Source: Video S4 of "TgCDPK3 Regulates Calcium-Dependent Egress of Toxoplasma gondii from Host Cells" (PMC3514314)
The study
The authors knock out a plant-like calcium-dependent protein kinase, TgCDPK3, in the parasite Toxoplasma gondii and compare mutant and wild-type parasites growing inside human foreskin fibroblasts and outside cells.

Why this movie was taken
It is the wild-type (RH Δku80 strain) recording of a pair; the knockout is filmed separately. Parasites were grown for about 30 h in the fibroblasts, inside a parasitophorous vacuole bounded by a membrane. They transiently express DsRed with a signal peptide that exports it into the vacuole space, so the fluorescence reports where the vacuole contents are. They were pre-treated with cytochalasin D, which disrupts actin filaments and so parasite gliding. The calcium ionophore A23187 (8 µM) is added at about 30 s. Left panel: apparently transmitted light; right panel: apparently DsRed fluorescence of the same field, in grey. One image every 10 s; printed clock (min:s) runs from 00:00 to 05:10. No scale bar is visible.

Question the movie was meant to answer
Does the distribution of DsRed change after ionophore is added and, if so, when and where?

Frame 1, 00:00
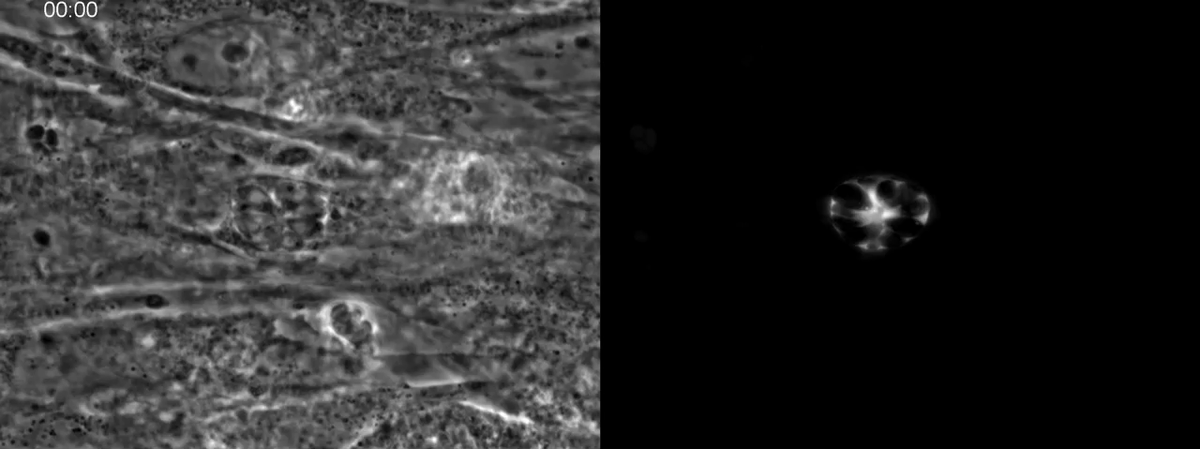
The parasites are still enclosed in an intact, resting vacuole inside a living fibroblast. Toxoplasma tachyzoites divide here around a common centre, and the vacuole membrane separates them from host cytoplasm. In this vacuole, secreted DsRed fills the space between the parasites: it is brightest in the core of the rosette and runs outward between the cells to a thin rim, while the parasite bodies stand out as dark, rounded profiles. The signal stops sharply at the vacuole edge and the surrounding host cell is dark, so the membrane is holding back a protein of this size. Other small parasite-like clusters nearby show little or no DsRed, as expected from transient expression.

From other work, a calcium rise in the parasite triggers microneme secretion, which releases adhesins for motility and a perforin-like protein, TgPLP1, that permeabilises the vacuole membrane; parasites then glide out. A23187 will impose that calcium rise in about 30 s. Because cytochalasin D disables actin-driven gliding, any DsRed escaping into the host would point to membrane permeabilisation rather than tearing by moving parasites. This wild-type response is the reference for asking whether TgCDPK3 links calcium to that step.

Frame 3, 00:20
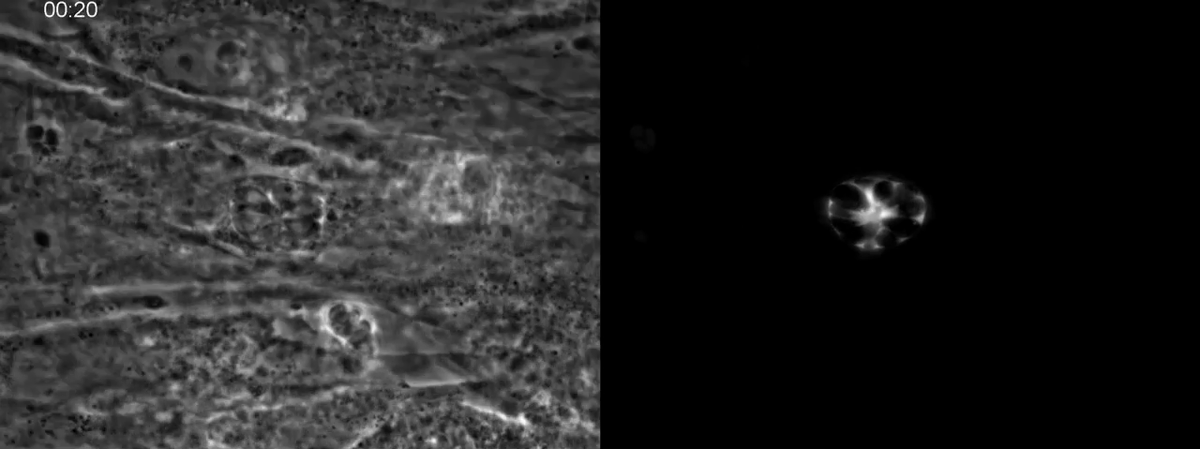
The vacuole stays sealed through this pre-ionophore baseline. DsRed keeps the same pattern at 00:10 and 00:20, with a bright core, spokes between the parasites and a thin rim, and none appears in the surrounding fibroblast. The parasites hold their places in the rosette, as expected for cells that are still intracellular and have had their actin disrupted.

This steadiness tells us that, over these 20 s, neither cytochalasin D pre-treatment nor the imaging light makes the membrane visibly leak. It does not tell us whether DsRed is bleaching, because the display seems to be stretched to its brightest point in every frame; where the reporter sits is therefore safer evidence than how bright it is. Calcium in the parasites is presumably still at resting level, with micronemes largely unsecreted, though nothing here measures either. The transmitted-light view dims and softens slightly across the whole field at 00:20, which probably reflects illumination, handling of the dish or focus rather than a host-cell response.

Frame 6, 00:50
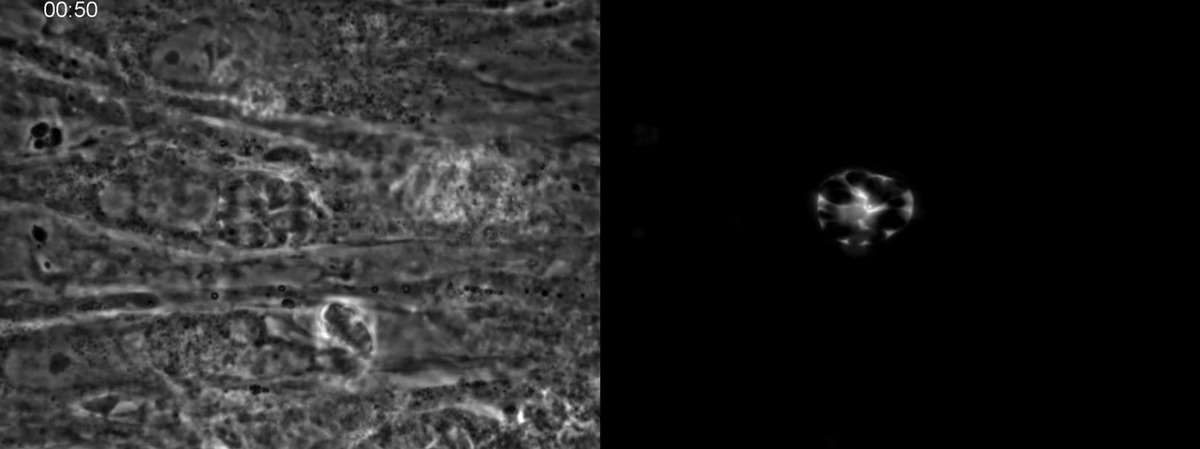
The vacuole membrane still holds DsRed about 20 s after the ionophore was due. At 00:50 the reporter still fills the core, the gaps between parasites and the rim, and the host cytoplasm stays dark. If calcium has risen in the parasites, it has not yet made the membrane visibly permeable to this protein. A lag is plausible, since A23187 must reach the parasites, and microneme secretion and pore formation must follow.

The parasites appear in a different arrangement, with a broader, softer core, mainly in one step between 00:30 and 00:40, but the vacuole keeps its length, width and area across that step. Small droplets in a neighbouring fibroblast come into focus at the same moment, so adding the drug probably shifted the focal plane and we now see another slice of the same rosette. A small host contraction or parasite movement can't be excluded. The faint haze at the vacuole's lower edge was already there at 00:20 and is more likely out-of-focus vacuole than leakage.

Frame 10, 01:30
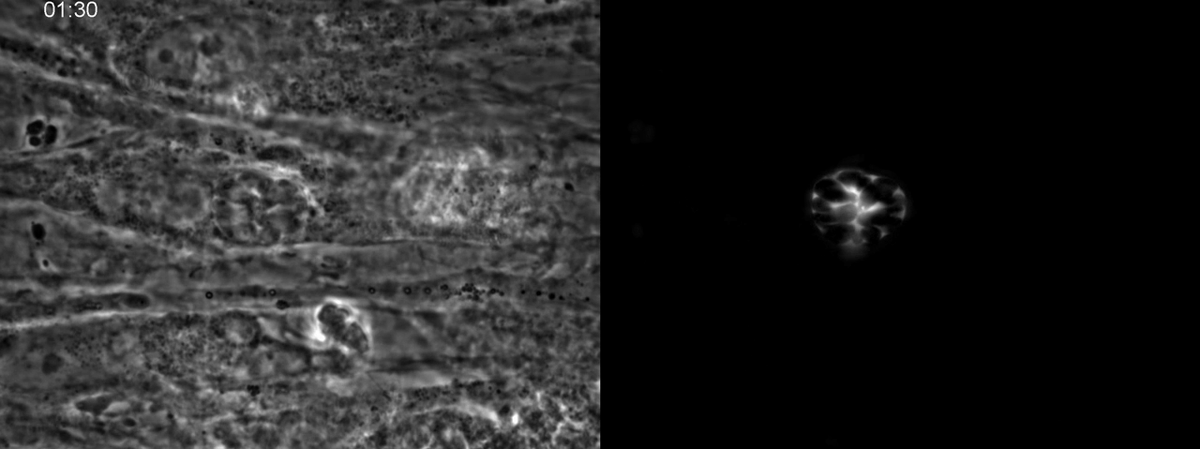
The vacuole membrane still retains DsRed about a minute after ionophore was due, and the parasites show no clear response yet. From 00:50 to 01:30 the rosette barely changes apart from a slow drift shared with the host cells: in transmitted light the parasites keep the same outlines, packing and neighbours, and DsRed keeps its core, spokes and rim.

The last step, to 01:30, brings only a slight change in the reporter. The lower rim softens and the haze beneath it becomes a little more noticeable, while the parasite outlines stay as they were. That may be a small change in depth or tilt of the vacuole, and an early parasite or membrane response is only a guess. The haze stays local and the host cytoplasm remains dark even around the nearby nucleus, so there is no convincing release. Calcium may already be high and microneme secretion under way, but this reporter becomes informative only when the membrane lets DsRed through. A response lasting longer than a minute before permeabilisation is compatible with a chain of steps, from calcium entry to secretion to pore formation.

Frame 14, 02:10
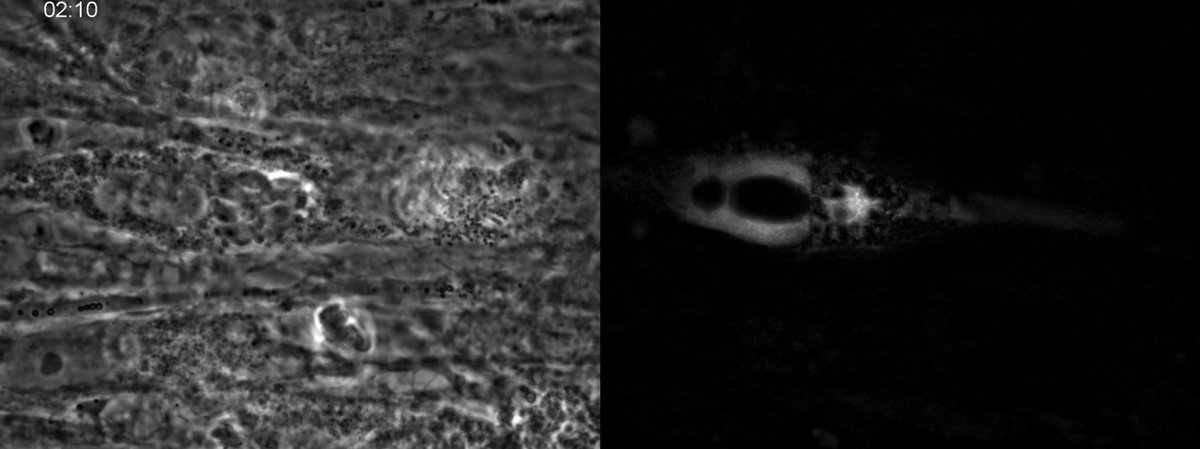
The vacuole membrane has become permeable: parasite-secreted DsRed is escaping into the infected fibroblast. Release is first clear at 01:40, about 70 s after ionophore was due, as a faint band beside the vacuole. By 01:50 it surrounds two dark compartments, and by 02:10 it reaches along the host's tapering process. The larger one is probably the host nucleus, since tetrameric DsRed is too big to enter freely; the smaller could be a nuclear lobe or an intact vacuole. Neighbouring cells stay dark, so the host plasma membrane appears to hold DsRed for now.

Inside the vacuole, the rim and spokes empty first, while the tightly packed core drains more slowly. The display gain rises, so contrast is safer evidence than brightness: the core is about eleven times brighter than the host cytoplasm at 01:40 and only about twice as bright at 02:10.

The parasites remain clustered, which argues against gliding out and favours membrane permeabilisation, probably by microneme-secreted TgPLP1; in other work, parasites lacking PLP1 fail to permeabilise this membrane when immobilised with cytochalasin D and given ionophore (PMC6294395). Parasite outlines change and host granules sharpen at 01:40, but droplets in a neighbouring cell blur in the same step, so a focus shift probably accounts for much of both. The plane then holds steady to 02:10 while DsRed keeps moving out.

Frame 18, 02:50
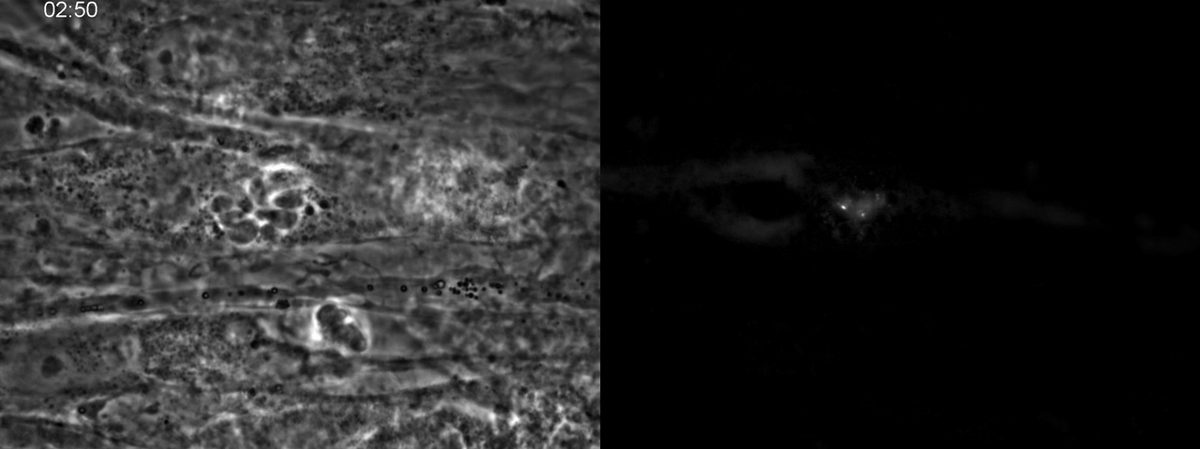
The parasites stay in their rosette while escaped DsRed spreads further through the fibroblast, so the vacuole membrane remains permeable without egress. From 02:10 to 02:40 the reporter fills the host's processes at both ends: the far process gains strongly relative to the cytoplasm around the nucleus, as expected for a protein diffusing down a long, thin cell. The contrast between vacuole core and perinuclear cytoplasm hardly changes over the same time, so the steepest part of the release is over. The large dark oval still excludes DsRed, supporting its identity as the nucleus. The smaller compartment loses its sharp edge, through DsRed entry or a focus change.

The vacuole core keeps a residue, and bright points stand out within it from about 02:30. These may be DsRed trapped between parasites or in the vacuole's membrane network, or still held in parasite secretory compartments. The parasites' outlines become crisper, then look rounder and more separate at 02:50. Droplets in a neighbouring cell are then in focus much as they were at 01:30, when the parasites were tightly packed, so some of this loosening is probably real.

The sudden dimming at 02:50 coincides with a refocus and with the display rescaling to the bright points. The distal processes dim about twofold and the perinuclear cytoplasm about threefold, so both effects contribute, and the step does not by itself show leakage through the host plasma membrane.

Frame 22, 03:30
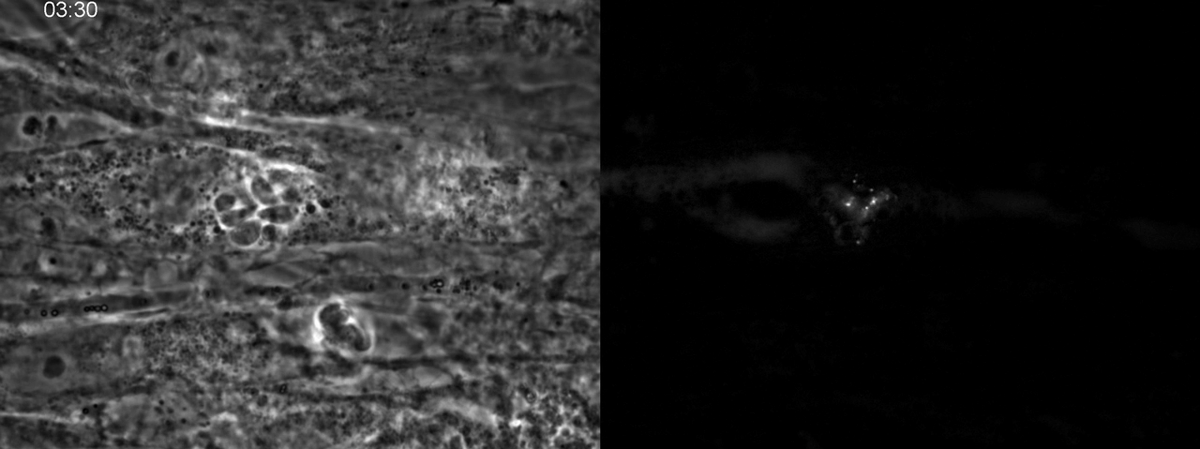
The permeabilised vacuole has settled into a slower phase: most soluble DsRed is already out, and the parasites still sit together in their rosette 3 min after ionophore was due. With cytochalasin D present, this continues to separate membrane permeabilisation from egress.

The fibroblast keeps a faint DsRed signal around the nucleus and along its processes, and the nucleus still excludes it. The far process gains on the perinuclear cytoplasm, whose displayed signal is no higher at 03:30 than at 02:50, so the escaped protein is still evening out along the cell. There is no sudden emptying of the host, so its plasma membrane probably still holds much of this protein, although a slow leak could be hidden by the changing display gain.

Inside the vacuole, bright points become more distinct, and by 03:20–03:30 thin DsRed outlines trace one or two rounded parasites at its edge. This residue probably lies in narrow spaces between parasite and vacuole membrane, in the membrane network, or in unsecreted dense granules. The membrane may therefore be leaky but still partly wrapped around the parasites. Their apparent rearrangement follows a focus excursion at 03:10, so it is not firm evidence of movement.

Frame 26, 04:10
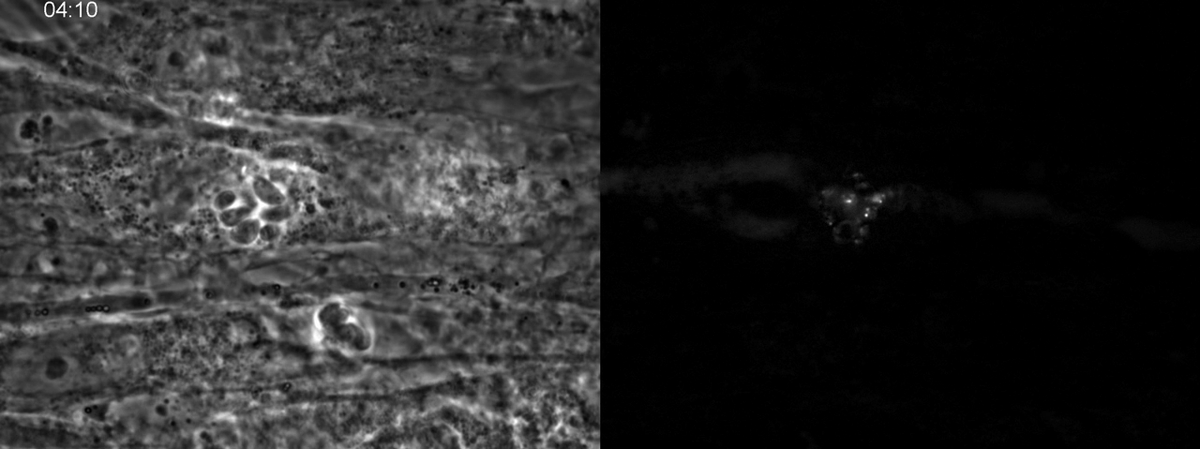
The permeabilised vacuole is in a slow late phase: the parasites remain clustered about 3 min 40 s after ionophore was due, and no new burst of DsRed leaves. The fibroblast keeps its faint reporter around the dark nucleus and along both processes. The perinuclear cytoplasm fades, most clearly on one side of the nucleus, while the far process holds its signal. DsRed is therefore still evening out along the cell, although focus drift may exaggerate the local fading. Some true loss is also likely, because the displayed background rises as the host signal falls; bleaching and a slow leak across the host membrane cannot be told apart here.

The parasites keep the same neighbours, but the bright gaps between them widen gradually and their bodies look more separate by 04:10. They may be loosening or rounding up inside a leaky compartment after prolonged calcium elevation. Nearby host structures also change appearance, so slow focus drift contributes.

The remaining DsRed is less concentrated in a few central points and appears as smaller points and partial outlines around several parasites. This fits reporter trapped at parasite surfaces or in vacuole membrane remnants better than a freely mixing pool, but parasite secretory compartments remain possible. Nothing here shows a second burst of release or egress.

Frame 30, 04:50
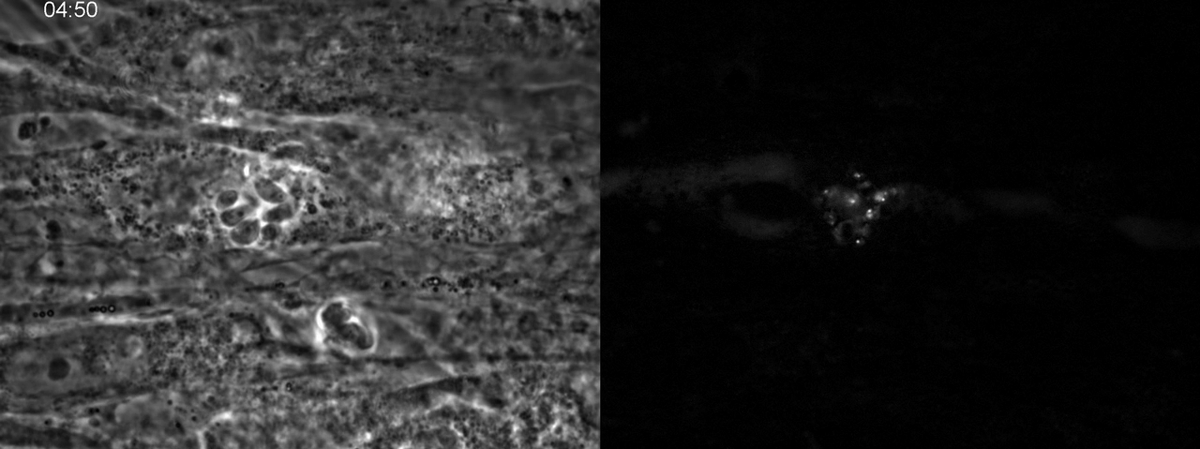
The permeabilised vacuole remains in its late phase: the parasites keep their places in the rosette about 4 min 20 s after ionophore was due, and no second release of DsRed is visible. The fibroblast's faint DsRed persists around the nucleus and along both processes, so the host has not emptied abruptly and its plasma membrane probably still retains much of the protein. Its displayed brightness stays similar only while background and grain rise with the display gain, so a slow decline by bleaching or leakage is likely and cannot be assigned. The nearby two-parasite vacuole also stays put, but without reporter it cannot show whether its membrane has opened.

The residual DsRed appears as more numerous, sharper points around the parasites by 04:50. Host granules sharpen abruptly at 04:40 while droplets in a neighbouring cell blur, so a focus shift probably reveals points at another depth rather than new secretion. Discrete points at different depths fit trapped or membrane-enclosed reporter, including dense granules, better than a freely mixing pool.

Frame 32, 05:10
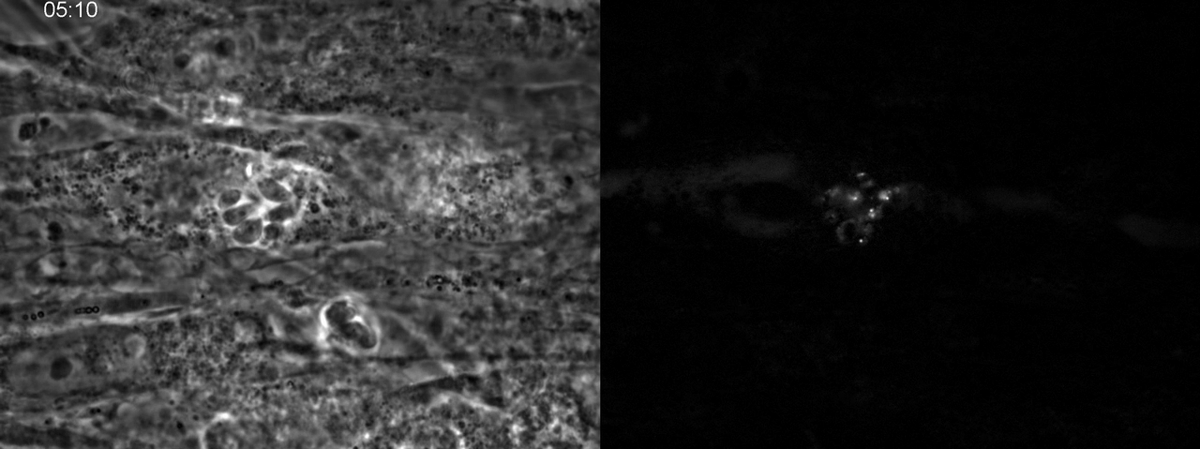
The permeabilised vacuole ends the recording in the same late state: the parasites keep their rosette about 4 min 40 s after ionophore was due, and no second release or egress occurs. The residual DsRed points and partial outlines stay in nearly the same places around the parasites over these 20 s, which supports a trapped or membrane-enclosed pool. The fibroblast still holds faint reporter around the nucleus and along its processes. The two-parasite vacuole changes only slightly, along with a small drift and softening of the field.

Overall, wild-type parasites lost most of their vacuolar DsRed to host cytoplasm, first visibly at 01:40, about 70 s after ionophore was due, and mostly within the next minute. Since they never left, permeabilisation did not need egress. TgPLP1 released from micronemes remains the likely cause. In the companion knockout recording, given the same cytochalasin D and ionophore, DsRed stays in the vacuole to 10:00, which argues against A23187 alone opening the membrane and fits a need for TgCDPK3. Each recording follows one labelled vacuole, so replicates and a no-ionophore control are still needed.

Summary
*Toxoplasma* parasites lived as a rosette inside a vacuole whose membrane held their secreted DsRed apart from the fibroblast's cytoplasm. Through 01:30, about a minute after ionophore was due, DsRed filled the core, the gaps between parasites and the rim, with no convincing release and no clear change in the parasites. From 01:40 DsRed entered the host, and by 02:10 it surrounded the dark nucleus and reached along a host process. The contrast between vacuole core and host cytoplasm fell about fivefold between 01:40 and 02:10, and release was mostly over by about 02:40. The escaped protein went on evening out along the fibroblast and probably declined slowly, while points and partial outlines of DsRed remained around the parasites to 05:10. The parasites stayed clustered throughout, as expected with actin disrupted.

From other work, parasite calcium triggers microneme secretion, and secreted TgPLP1 permeabilises the vacuole membrane: parasites lacking PLP1 and immobilised with cytochalasin D fail to do so after ionophore (PMC6294395). That pathway probably explains the release, but calcium, micronemes and TgPLP1 were not imaged here.

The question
Yes: the movie clearly shows DsRed redistributing from the vacuole into the cytoplasm of the infected fibroblast. The signal is confined at 00:00–01:30, first escapes at 01:40 (about 70 s after ionophore was due), surrounds the nucleus by 01:50 and spreads along the host's processes by 02:10–02:40. Frames at 02:50, 04:10 and 05:10 show the lasting result: faint host signal and a punctate residue among the parasites. Focus steps and a display that rescales from frame to frame prevent reliable measurement of the amounts, but not of where DsRed is. In the companion knockout recording, treated the same way, DsRed stays in the vacuole to 10:00. That argues against direct ionophore damage and fits a role for TgCDPK3, although each recording follows one labelled vacuole and there is no no-ionophore control.

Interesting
1. Some DsRed stays behind as points and parasite outlines. It may be trapped against vacuole membrane remnants or held in dense granules. I am confident that it persists, but not where it sits. Co-imaging dense-granule and vacuole-membrane markers in three dimensions would test this.

2. The parasites look rounder and more separate at 02:50 than at 01:30, with nearby structures in similar focus, and the gaps between them are brighter in transmitted light by 04:10. This could reflect calcium-driven shape change or loss of vacuole contents, after release began rather than before it. Confidence is low to moderate because focus shifts. Z-stacks with a parasite calcium sensor, with and without TgPLP1, would help.

3. The fibroblast still holds DsRed at the end while its nucleus largely excludes it, suggesting that permeabilisation initially spares the host plasma membrane and nuclear envelope for a protein of this size. Confidence is moderate, since slow leakage and bleaching look alike here. Smaller molecules may already pass: in other work, ionophore and cytochalasin D let propidium iodide into cells infected with wild-type but not PLP1-deficient parasites within minutes (PMC4223073). Adding a membrane-impermeant dye outside the cells and expressing differently sized host reporters would test selectivity.

